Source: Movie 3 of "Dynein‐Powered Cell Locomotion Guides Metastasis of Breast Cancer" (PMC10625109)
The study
The authors grow human breast cancer cells on printed collagen patterns that imitate aligned tissue fibres, and use drugs to test what actomyosin and microtubule motors each contribute to cell shape and movement.

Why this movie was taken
It is the low-contractility condition, to be compared with a vehicle (DMSO) control movie. Metastatic MDA-MB-231 cells are treated with blebbistatin (25 µM in the methods), an inhibitor of non-muscle myosin II. The time of drug addition relative to 00:00 is not stated. The gel is rigid (G′ = 55 kPa). Cells are seen in grey transmitted light, without a fluorescent cell marker. One field is shown; green in the upper right quadrant marks the collagen grid there (lanes 1 µm wide, 15 µm apart, crossing at 22°), whose long axis is vertical. A black box carries the clock and scale bar (100 µm). The clock runs from 00:00 to 12:32 (hours:minutes) over 93 frames, about 8 min apart if evenly spaced.

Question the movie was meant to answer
What do the shape and movement of these cells on the grid look like when myosin II is inhibited?

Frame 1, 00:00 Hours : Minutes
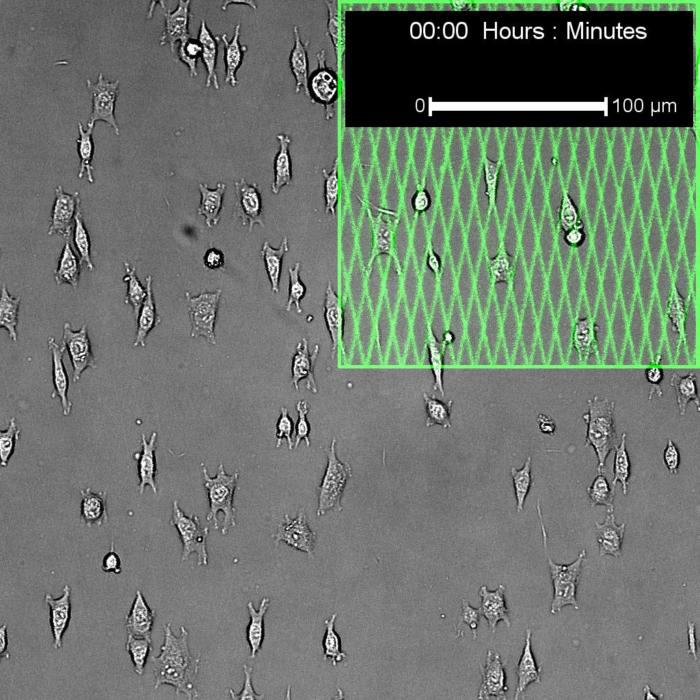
These MDA-MB-231 cells can adhere firmly only where collagen is printed, so integrins anchor them along 1 µm lanes while the cell body bridges the gaps between. Normally, Arp2/3- and formin-driven actin polymerisation pushes protrusions along the lanes. Myosin II pulls on the actin network, tensing the cortex, loading adhesions and retracting the rear, while microtubules and their motors support extension and polarity. Blebbistatin holds myosin II in a weakly actin-bound state, so the experiment asks what shape and movement remain when protrusion continues with little contraction. The gel is stiff enough that the cells probably deform it little.

At this point most cells are compact, about 25–45 µm long, and aligned with the grid's long axis. Many have short forked ends, as expected if neighbouring protrusions follow diverging lanes, and broader cells span several lanes with inward-curved edges between their anchored tips. Such arcs suggest the cells still carry tension, from residual myosin activity or from membrane and cortex elasticity. Hardly any cell trails a long, hair-thin process, so the stretched, poorly retracted tails expected of myosin inhibition are not yet present; perhaps the drug was added recently. A few rounded, refractile cells may be dividing, weakly attached or dying. One frame cannot show movement.

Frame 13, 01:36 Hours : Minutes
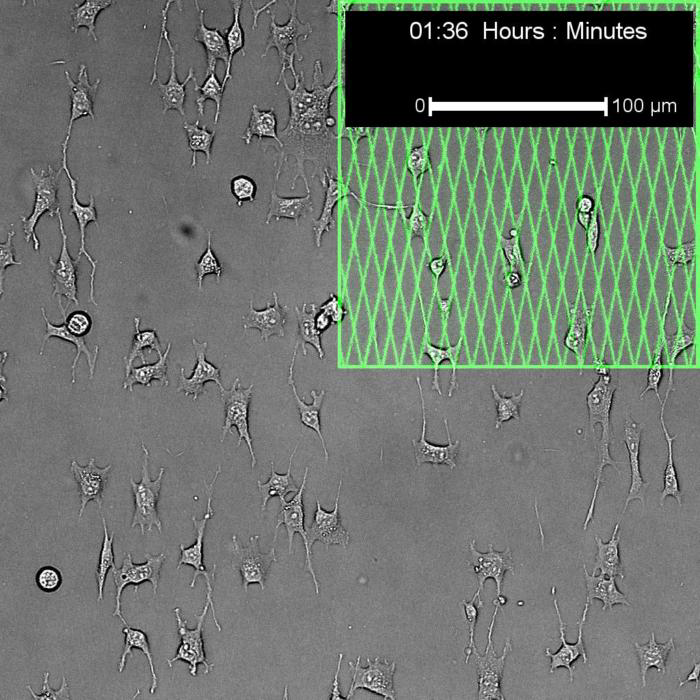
The cells keep protruding and travelling while their rears retract slowly, the imbalance expected when myosin II is inhibited. Many compact spindles have become flatter bodies with long, thin processes along the lanes. One cell below the marked grid advances about 25 µm, and its two short rear corners stretch into tails roughly 40 µm long. Actin polymerisation at the front probably supplies the drive, while weak contraction leaves old adhesions holding on. Some processes may instead be extending forward, helped by microtubules. The progressive change fits a recently added drug, but spreading after a recent medium change could contribute. Near the top, a large rounded cell flattens within about 16 minutes into a very broad cell with several nucleus-like bodies, perhaps from an earlier failed division.

Curved edges between anchors persist, so some tension remains. Several cells round up, and two bright, paired bodies resemble cleaving mitotic cells; blebbistatin commonly impairs cytokinesis, so inhibition may be incomplete, and separation is not established. At lower right, a cell's corner joins a hair-thin strand by 00:32 and parts from it by 00:40, leaving the strand in place: abandoned membrane or debris.

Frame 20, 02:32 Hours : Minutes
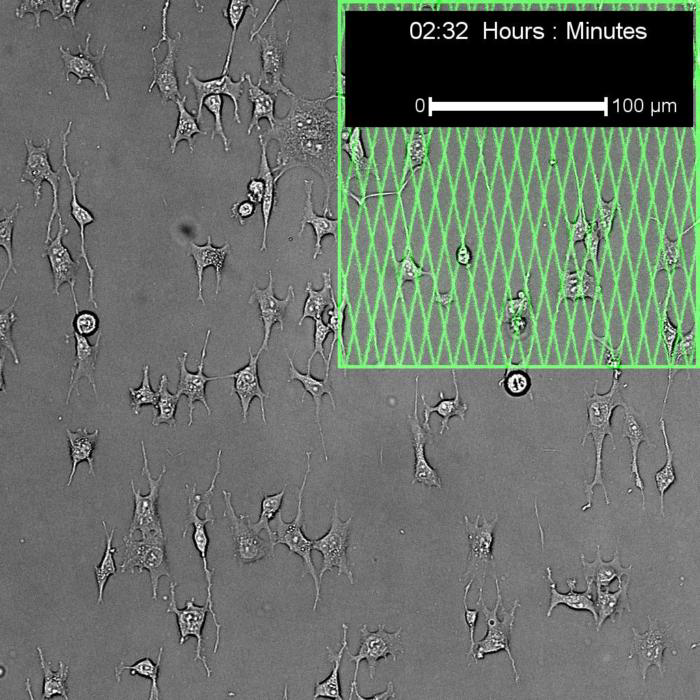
Loss of contraction is slowing rear release rather than blocking it. The two-tailed cell below the grid gives up one tail and narrows into a spindle along the other, while a broad cell on the marked grid climbs about 30 µm and draws in the tail behind it. Membrane and cortex elasticity, adhesion turnover or residual myosin II could do this.

Near the lower right, a cell moves about 30 µm toward the tips of its two long processes, much of it in about 16 minutes, so those were leading extensions rather than tails. Lanes probably let polymerising protrusions anchor far ahead until the body follows.

One rounded cell becomes two smaller round bodies, consistent with cleavage, although daughter separation or fragmentation cannot be settled here. Another rounded cell on the grid flattens and respreads. A third, round at lower left since about 01:12, loosens after 02:00 and is probably the sphere carried to the grid's lower edge by 02:16; that is drift, not migration, and shows how little holds a rounded cell down.

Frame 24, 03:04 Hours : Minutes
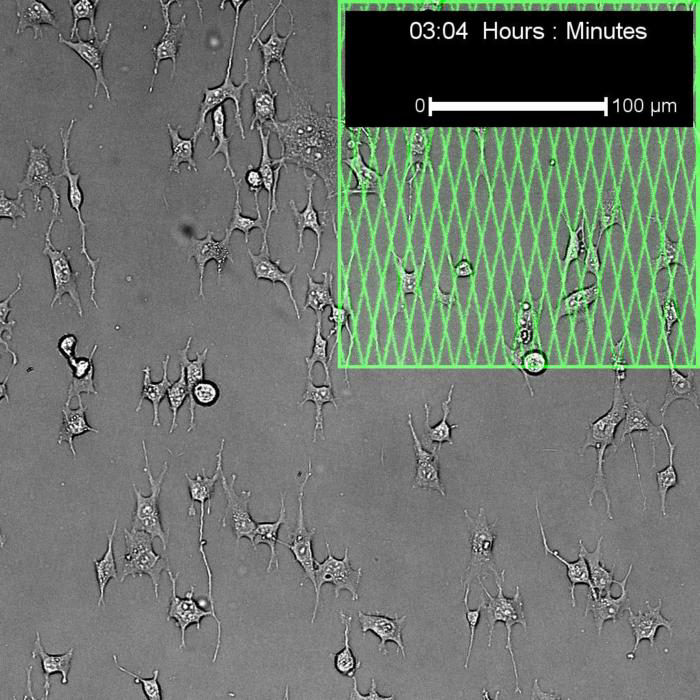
Cell division is getting past its contractile steps despite blebbistatin. At left, a round cell elongates and within about 16 minutes becomes two lobes joined by a narrow neck. Furrowing normally needs myosin II to constrict the equator, so inhibition is probably partial, though myosin-independent furrowing is possible; abscission is not seen. Of the earlier paired bodies beside the very broad cell, one appears to have flattened and grown processes while the other stays round, strengthening the division reading.

A spread cell tethered to its neighbour rounds up over about 24 minutes, and its body ends beside that neighbour as the tether shortens. Adhesion loss, osmotic pressure and residual cortical tension could round it, with tether recoil drawing it across; it may be entering mitosis.

Interphase migration still shows weak rear release: below, a slim cell advances about 25 µm and broadens at its front, while its beaded tail stays anchored and stretches to roughly 90 µm.

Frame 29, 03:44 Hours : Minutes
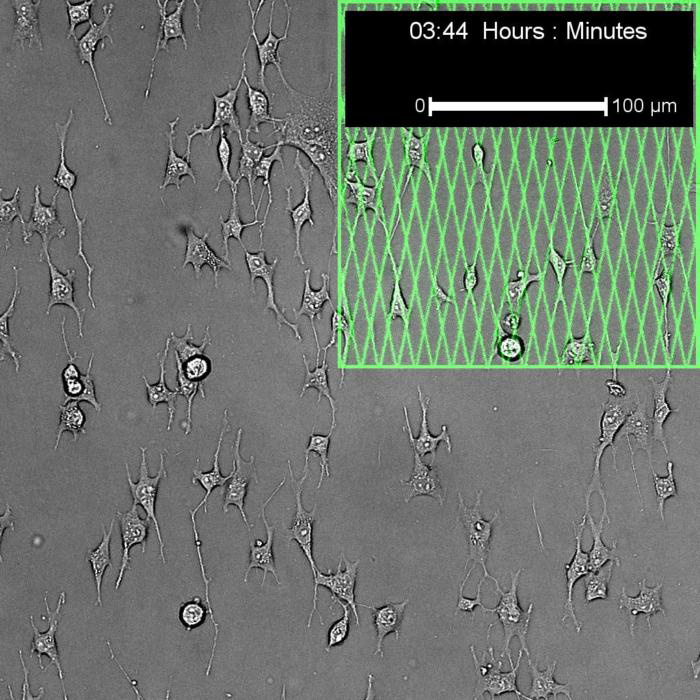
These cells can still dismantle their adhesions and round up quickly under blebbistatin. The spread cell beside the long beaded tail becomes a sphere about 15 µm across in the last 8 minutes, losing its arms and its thin link to a neighbour. Mitotic entry is likely, with osmotic swelling and residual myosin II rounding a cell whose focal adhesions have come apart; abrupt detachment is the alternative.

Division looks less secure. The two-lobed cell stretches its neck further, then by 03:20 its lobes snap together and stay in contact. Bridge recoil could do this, as could an incomplete furrow starting to regress. The nearby round cell has not cleaved after 40 minutes.

Migrating cells still shed their rears slowly. The beaded tail remains anchored and kinks as its cell shifts sideways, suggesting pinning partway along. At lower right, a cell whose process had joined an old substrate strand loses that link between 03:28 and 03:36. The strand has lain there since the start and does not move, so the cell lets go of an existing track rather than shedding a new tail. On the grid, one cell advances while stretching a long tail.

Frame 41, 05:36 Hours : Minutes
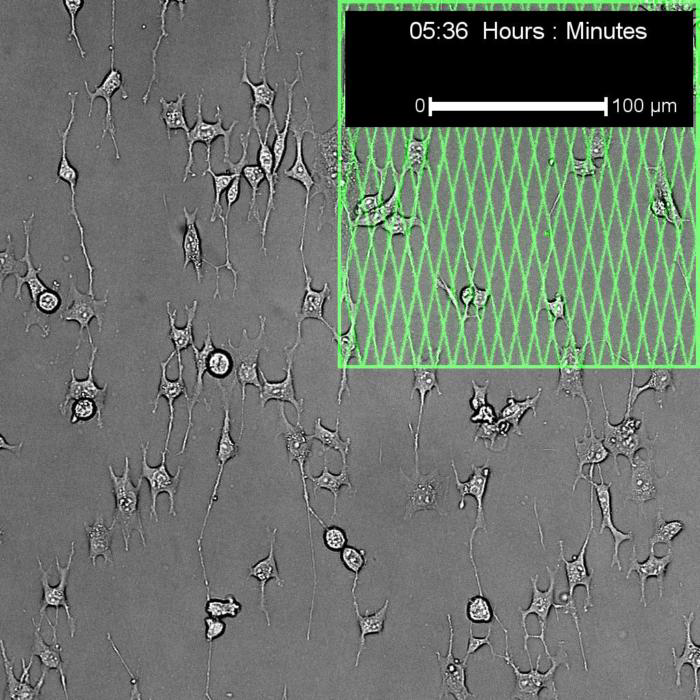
Migration and cell division now respond differently to myosin inhibition. On the grid, one small cell follows its leading process about 65–70 µm along the lanes in 80 minutes, reaching a neighbour without leaving an obvious long tail. Actin polymerisation guided by narrow adhesions can probably drive fast travel when rear adhesions let go easily. Where they do not, cells stretch or stall: the beaded tail remains anchored, while a bipolar cell at upper left barely moves in nearly two hours, spanning over 100 µm between opposing processes.

The sphere formed at 03:44 stays round for about 95 minutes, then becomes irregular lobes within 16. Another at the grid's lower edge is lobed by 05:04, across a 24-minute gap in the recording, and parts appear to flatten afterward. Mitotic exit with poorly organised furrowing fits, but death is possible. A third cell remains round throughout, suggesting mitotic delay or poor adhesion. The lower paired bodies are probably two cells that met, not daughters: a spread cell draws itself in and rounds by about 05:20 against a neighbour that was already round.

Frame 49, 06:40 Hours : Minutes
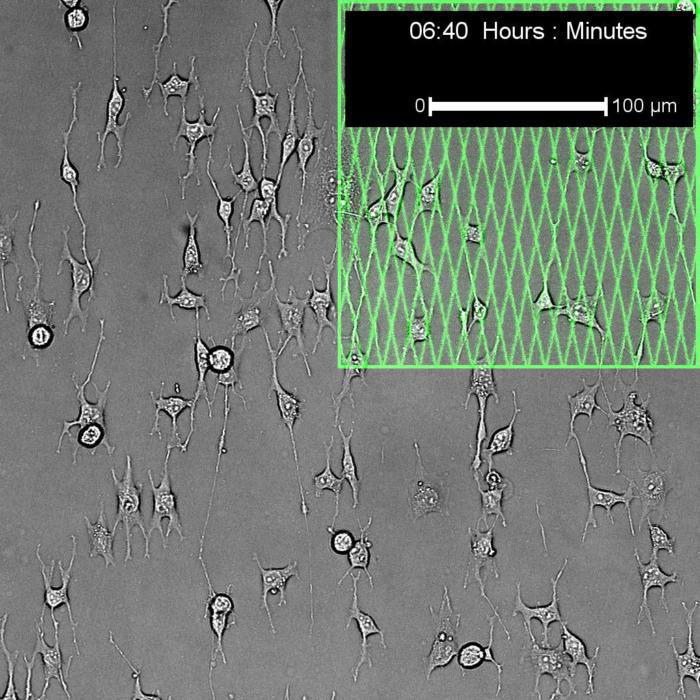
Blebbistatin is leaving protrusive pulling intact while rears stay pinned. The cell with the beaded tail climbs about 40 µm along its lane to the persistently round cell, stretching the tail from roughly 80 to nearly 120 µm. Its bead is carried most of the way but the lower kink hardly moves, supporting pinning partway along; adhesions there probably turn over too slowly. The bipolar cell at upper left and three broad, multi-armed cells remain almost stationary, perhaps held by opposing protrusions.

The lobed cells are recovering, which makes death less likely. At the grid's lower edge, parts respread into cells with processes. Below the beaded tail, lobes gather within about half an hour into a round part and a tapering part; furrow regression or incompletely separated daughters would fit. Of the two cells that met below, the one that rounded first flattens and grows processes without visible cleavage, while the newly rounded one stays round. Rounding can therefore be reversed without division. A rounded cell at left shows a central bar suggestive of aligned chromosomes, and a spindle cell above newly rounds up, so mitotic entry probably continues.

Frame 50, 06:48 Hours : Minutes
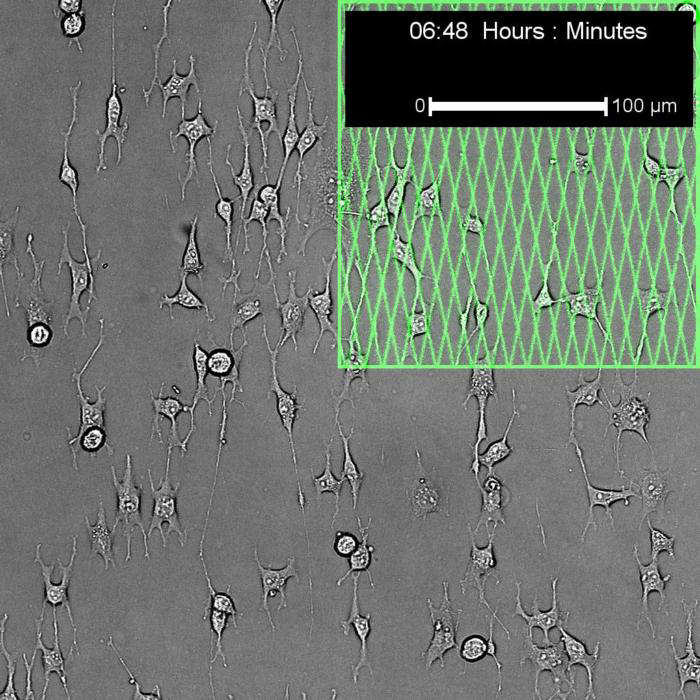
The migrating cells are still moving by protrusion at the front, with slow release behind. The cell with the beaded tail gains roughly 5 µm, drawing beside the persistently round cell and sending branches ahead. Its bead is carried forward by a similar distance while the lower kink stays fixed, so traction reaches the near tail but the pinned site still resists it.

Retraction is selective: at lower right, a multi-armed cell shortens one upper arm by about 10 µm in 8 minutes while its other arms hold. Losing that arm's end adhesion could let membrane elasticity or residual myosin II draw it back.

Below the tail, the lobed pair's rounder part loses some of its refractile rim and flattens, and the boundary with its tapering partner looks sharper. That favours respreading daughters over furrow regression, though overlap remains possible. The rounded cell at left has not cleaved.

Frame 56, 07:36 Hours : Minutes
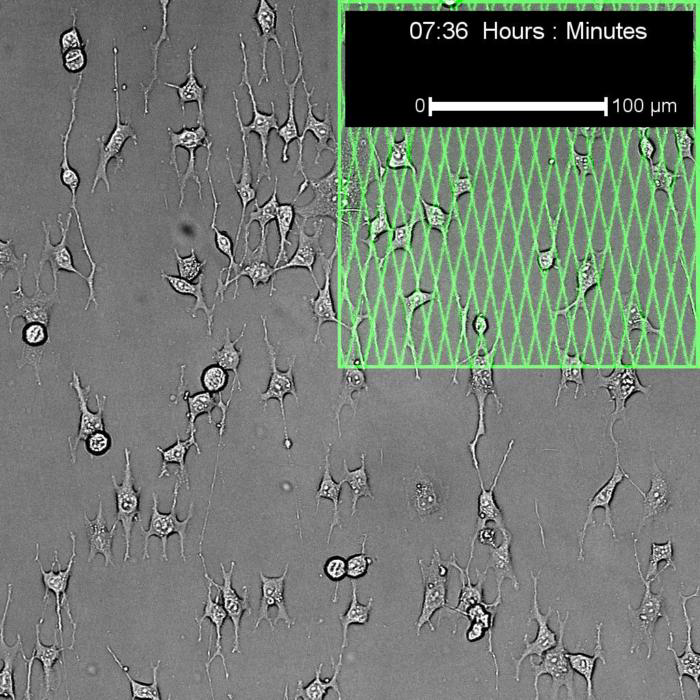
Rear release is now catching up with protrusion in several cells, so adhesion failure rather than uniform drug action seems to set the timing. On the marked grid, a broad cell loses its long lower tail within about 16 minutes. Its thin tether to a neighbour then disappears between 07:20 and 07:28, and both cells shift up the lanes, the neighbour about 13 µm in 16 minutes. Losing an opposing anchor probably frees protrusive traction and stored elastic tension; residual myosin II could help. Left of the grid, a spindle cell's tail shortens from roughly 55 to 35 µm, carrying its end bead with it.

Below the older pinned tail, the lobed pair has flattened into two side-by-side bodies with their own processes, strengthening the daughter reading, though a bridge could persist. At lower right, a round cell becomes lobed in the last 8 minutes: attempted cleavage or blebbing. The rounded cell at left remains uncleaved, so mitotic progress is uneven.

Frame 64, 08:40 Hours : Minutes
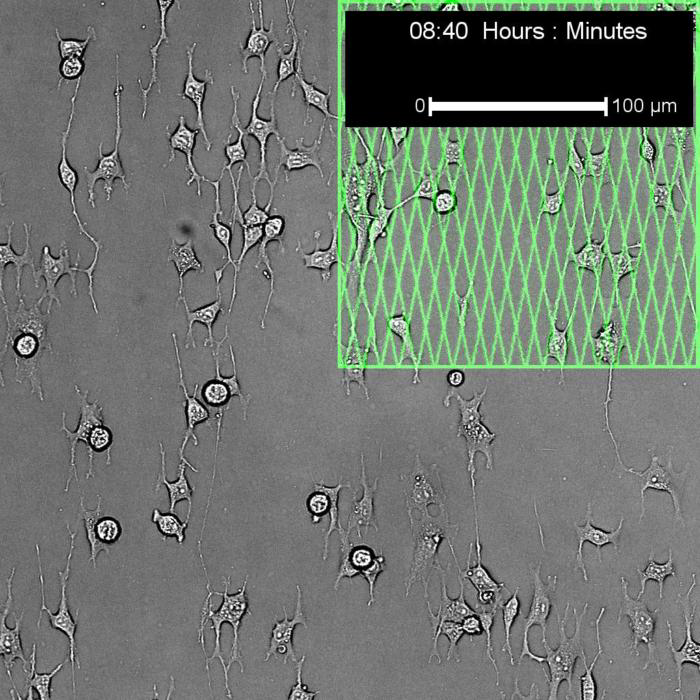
Cells are rounding up faster than rounded cells are dividing or respreading, so mitotic progress probably lags behind entry. A spindle cell at left becomes a sphere by 08:00 and stays round for the next 40 minutes. Another rounds beside the lower pair, and one on the grid rounds by 08:32, while the older sphere at far left remains uncleaved after four hours. Prolonged mitosis through incomplete rounding or a disturbed spindle is plausible, but cell stress would look similar. Some exits continue: the cell that became lobed at lower right is two touching bodies by about 08:00, and one then flattens while the other stays round. At upper left, a compact cell flattens while its barred partner stays round.

Migration keeps its stretch-and-release pattern. A broad cell at the grid's lower edge climbs about 25 µm, drawing out a tail of roughly 60 µm. Below the grid, a cell descends about 40 µm, losing one upper arm while the other stretches into a thin tether. On the grid, another loses its swollen tail between 08:16 and 08:32, showing that individual adhesion failures still permit abrupt release.

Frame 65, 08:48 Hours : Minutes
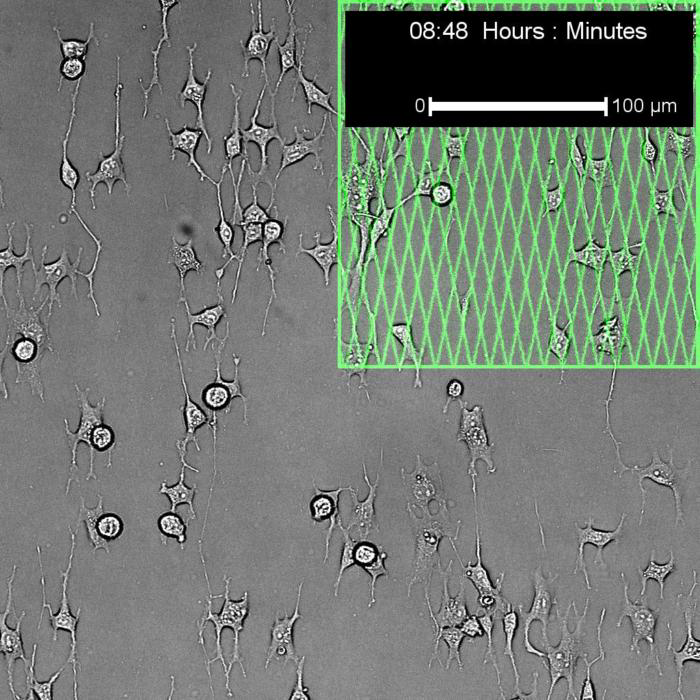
Rounding and respreading continue side by side, so adhesion and cortex remodelling remain active under blebbistatin. At lower left, a contracted cell with stubby arms becomes an almost smooth sphere with small lobes at its lower edge. Swelling, adhesion loss and residual myosin II could drive this; the lobes may be blebs or partly withdrawn arms, and mitotic entry is only one possibility. In the crowded group near the bottom, the rounder of the two bodies from the cell that lobed at 07:36 turns irregular and multi-lobed within these 8 minutes. As its sibling body has already flattened, this is probably the start of respreading, though blebbing looks similar. Most other spheres stay uncleaved.

Arm withdrawal is again local. Just below the grid, a cell's upper end shortens by roughly 10 µm and its body compacts, while its long lower process holds; freed adhesions probably let elastic tension or remaining myosin II pull the end in. To its right, the long tether below the grid stays attached, so release still depends on individual anchors.

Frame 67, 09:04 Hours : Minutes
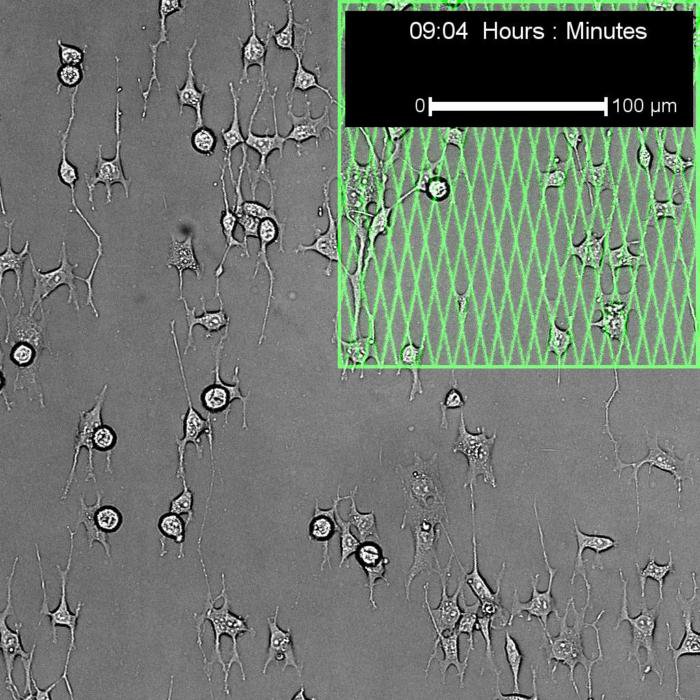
Blebbistatin-treated cells can still take themselves apart and re-anchor within minutes. At upper left, an armed, spread cell pulls in its body by 08:56 and is a smooth sphere by 09:04. Adhesion disassembly with osmotic swelling and residual myosin II probably rounds it, perhaps for mitosis. In the crowded group near the bottom, the lobed body flattens and grows processes over the same interval, so both products of the cell that lobed at 07:36 have now respread; this supports mitotic exit over death, though complete separation is not resolved. In the trio nearby, the older sphere again shows the central bar it has shown on and off since about 07:10, suggesting chromosomes held aligned rather than a new furrow. The other spheres remain uncleaved.

The small lobe on the sphere at lower left persists throughout, making a short-lived bleb unlikely; a poorly withdrawn arm or attached fragment fits better.

Migration can still be quick: beside the crowded group, a spindle cell descends roughly 15 µm along its long lower process without leaving a long tail. The long tethers below the grid hold, so rear release remains site-specific.

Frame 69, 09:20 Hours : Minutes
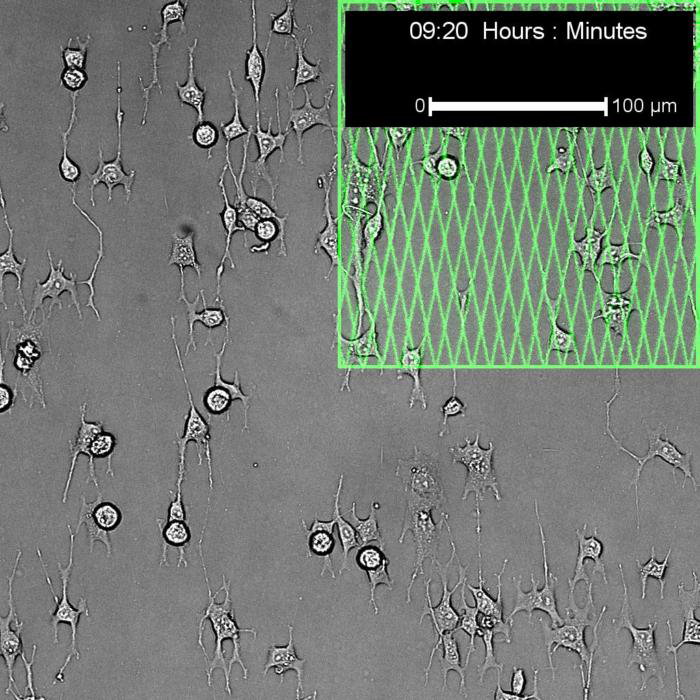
Loss of adhesion lets stretched cells recoil abruptly, even under blebbistatin. In the cluster left of the grid, a cell keeps its roughly 60 µm tail at 09:12, but by 09:20 it is a sphere with only a curled stub below. Adhesion failure and membrane or cortical elasticity, perhaps with residual myosin II, probably drive both changes; mitotic entry would explain the rounding. On the grid, a rounded cell and its attached neighbour lose their long side tether between 09:12 and 09:20, and the sphere shifts about 12 µm up the lanes. Lower on the grid, another cell loses its lower tail.

At far left, a sphere becomes irregularly lobed by 09:12 and stays so, consistent with disordered mitotic exit, though death remains possible. The barred sphere in the lower trio has not cleaved and its bar is less distinct, so an advancing furrow looks less likely than chromosomes seen edge-on. The lower-left sphere becomes smooth, favouring a slowly absorbed arm over an attached fragment.

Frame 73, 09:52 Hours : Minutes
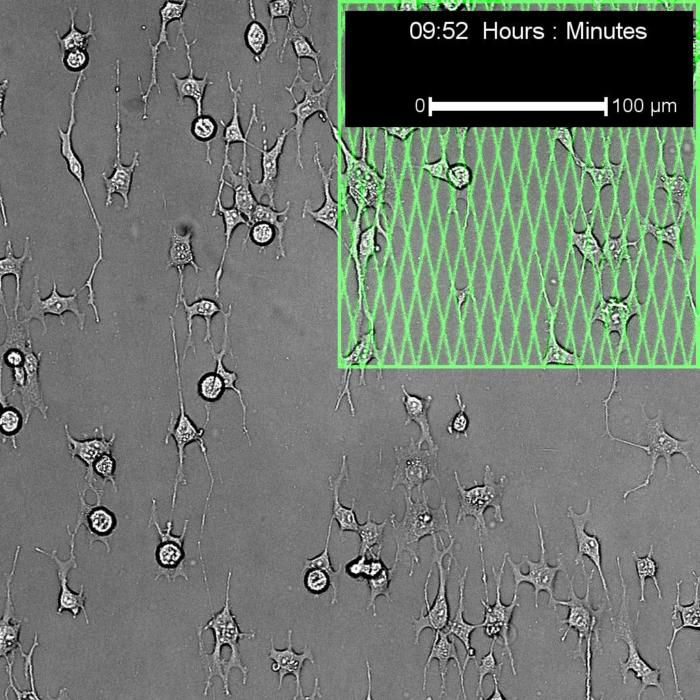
Mitotic-like cells are progressing unevenly, and some now seem to exit. The irregularly lobed far-left sphere resolves into two stacked round bodies by 09:28, and the lower one later flattens. This favours late division over death, although two complete daughters are unproven. In the lower trio, one sphere becomes transversely lobed by 09:44: attempted cleavage or disordered exit. A sphere left of the grid shows a central bar, suggesting aligned or separating chromosomes. The cluster sphere absorbs its curled stub, and a long spindle at the top shortens into an oval, perhaps entering mitosis.

Rear release remains local. At left, a cell beside a rounded partner loses its roughly 30 µm lower tail by 09:36. At lower left, a spindle keeps its lower process until 09:44, then by 09:52 has only a stub, its body about 9 µm farther up. Adhesion failure probably frees elastic tension and opposing traction, with residual myosin II a possible contributor.

